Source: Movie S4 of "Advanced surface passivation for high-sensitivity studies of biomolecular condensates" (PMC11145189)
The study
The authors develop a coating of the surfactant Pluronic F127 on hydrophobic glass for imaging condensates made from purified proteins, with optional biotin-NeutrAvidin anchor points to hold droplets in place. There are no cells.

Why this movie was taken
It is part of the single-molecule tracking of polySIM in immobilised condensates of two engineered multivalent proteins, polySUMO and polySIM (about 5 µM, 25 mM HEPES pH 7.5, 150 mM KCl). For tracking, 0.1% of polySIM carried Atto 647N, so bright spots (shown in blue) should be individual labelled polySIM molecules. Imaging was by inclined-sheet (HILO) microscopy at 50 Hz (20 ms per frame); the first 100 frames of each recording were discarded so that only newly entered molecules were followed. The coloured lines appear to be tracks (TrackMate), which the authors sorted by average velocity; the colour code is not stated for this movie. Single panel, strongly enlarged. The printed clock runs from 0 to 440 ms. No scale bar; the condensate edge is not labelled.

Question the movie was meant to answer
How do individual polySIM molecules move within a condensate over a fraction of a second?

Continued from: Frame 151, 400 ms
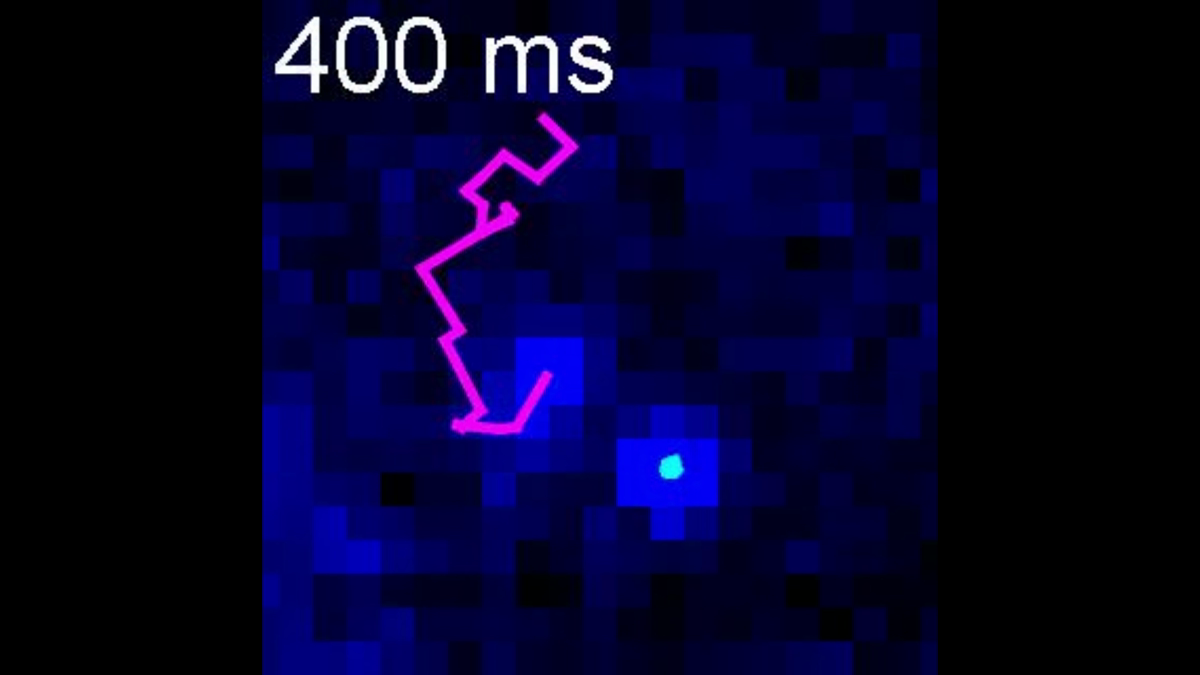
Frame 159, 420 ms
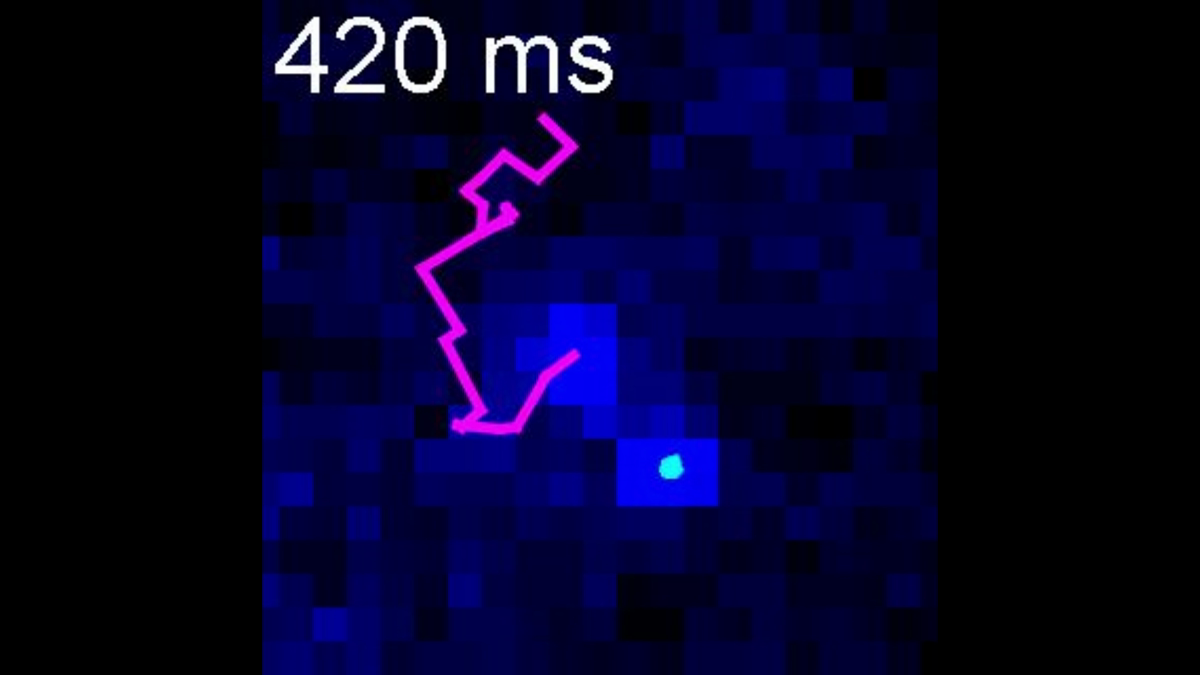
The upper polySIM chain keeps moving through the network, with a twenty-first step of about 1.1 camera pixels, close to its average. It was probably not caught firmly after its jump at 400 ms, whereas several earlier long steps were followed by a short one. The whole signal shifts with the track, so localisation error alone is unlikely to explain the step. It turns by only about 25 degrees, but one shallow turn does not show a pull.

The chain is now about 7.1 pixels from its start, which random steps of these sizes would reach about one time in five. Ordinary diffusion through exchanging SUMO-SIM contacts therefore suffices, although an elastic pull remains possible.

The lower chain stays held through 420 ms, with the mobile chain only about 4.4 pixels away, their closest approach yet. Such contrast at short range suggests that the holding is local, whether by SUMO contacts, the glass or the droplet's surface. The outer parts of the two signals nearly meet, but their bright centres remain separate, so neither contact nor confusion of identity is indicated.

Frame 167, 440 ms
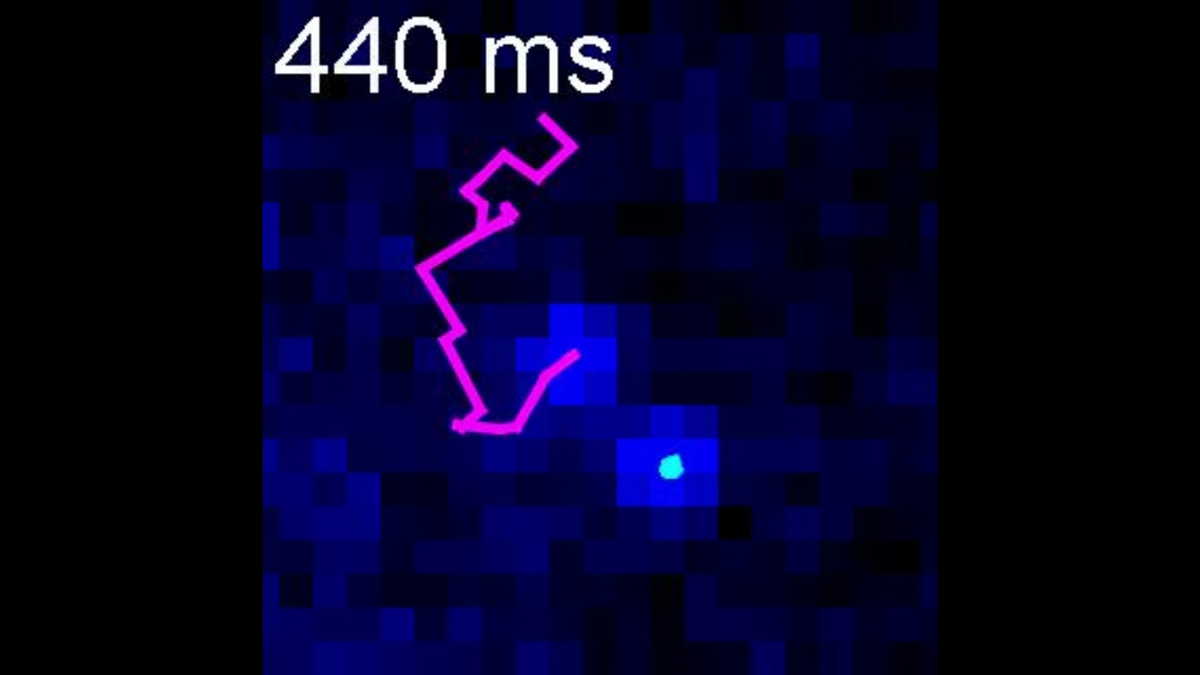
The upper polySIM chain pauses at the end of the recording, possibly because more of its motifs have docked on SUMO domains after two longer steps. Its track gains no visible segment and its signal stays centred in nearly the same place, so any movement is within localisation error. The unchanged line could also mean tracking ended at 420 ms, but the signal itself argues against a long step. As at 340 ms, one such stop could be chance.

The faint light between the two molecules has weakened without either centre moving, supporting the earlier reading that they were not in contact.

The lower chain stays within about half a pixel for the full 440 ms, while the upper one ends about seven pixels from its start. The contrast is therefore secure for these two molecules: one travels through the liquid, the other is held. The upper chain's whole record of steps and turns fits diffusion at a single rate, so alternation between slow and fast states is possible but not needed. What holds the other remains unresolved; in the companion recording most immobile polySIM lies at the condensate edge rather than spread over the droplet, which makes the droplet's surface a candidate besides SUMO contacts and glass.

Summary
PolySUMO and polySIM condense because many weak SUMO-SIM contacts cross-link them into a liquid network; a single contact has a dissociation constant of about 15-20 µM (PMC10859935). A polySIM chain should travel as its motifs release and redock, though the movie shows only movement, not binding.

Two labelled polySIM molecules are followed. One wanders with repeated sharp turns. It lingers in a patch about 1.5 camera pixels across from 100 to 220 ms, nearly pausing at 180-200 ms. It then mixes long steps (up to about 2.4 pixels at 300 ms) with short ones, reaching about 9.5 pixels from its start at 320-360 ms. It almost stops at 320-340 ms, turns back by 400 ms and ends about seven pixels out, showing no measurable movement at 420-440 ms. Random steps of these sizes account for that final distance, so neither flow nor directed motion is needed.

The other stays within about half a pixel throughout, so droplet drift did not carry the first. SUMO contacts, the droplet's surface or the coated glass could be holding it.

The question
The movie answers partly. It clearly shows that two polySIM molecules in one field behave differently over 440 ms: one diffuses over several pixels while the other stays in place. The 20 and 40 ms frames show the difference emerging, and 100, 200, 300 and 440 ms show it persisting. The mobile chain's average step, about 1.2 pixels root-mean-square per 20 ms, and the spread of its steps and turns fit ordinary diffusion at one rate, and its early confinement did not last.

Two tracks cannot give the fraction of mobile molecules or prove switching between states. Without a scale bar or a condensate edge, I cannot give a diffusion coefficient or confirm where within the droplet either molecule sits.

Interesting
1. The mobile chain shows stops of about 20-40 ms (180-200, 320-340, 420-440 ms), perhaps temporary docking of extra motifs. In postsynaptic-density condensates, tracked receptor fragments do switch between confined and mobile states (PMC10264073). Confidence here is low: one rate of diffusion gives as strong a contrast between slow and fast stretches about one time in ten. Hidden-state analysis of many tracks, at faster frame rates and with fewer or weakened SIMs, would test it; binding predicts shorter pauses.

2. The held chain stays put at least ten times longer than those stops, even with the mobile chain moving about four pixels away, so its hold is probably local. In the companion recordings, about two thirds of the immobile-track signal lies in the outer quarter of each condensate's projected area, against about a fifth for mobile tracks. That argues against simple sticking across the glass footprint for most immobile molecules and points to the condensate surface, with some held spots inside. A tightly linked cluster also remains possible, since the fitted escape rate from the confined state in postsynaptic-density condensates implies holds of nearly a second (PMC10264073). The contrast is certain, the cause for this molecule is not. Locating held molecules in depth, varying passivation and adding free SUMO as competitor would separate these.

3. The mobile chain stays visible for 440 ms, although free three-dimensional diffusion might carry it out of focus. Movement along an interface is a weak guess: mobile tracks in the companion recording fill the droplets without gathering at the edge, but a projection cannot exclude the face toward the glass, and tracking favours molecules that remain in focus. Three-dimensional tracking with the droplet edge marked would test it.

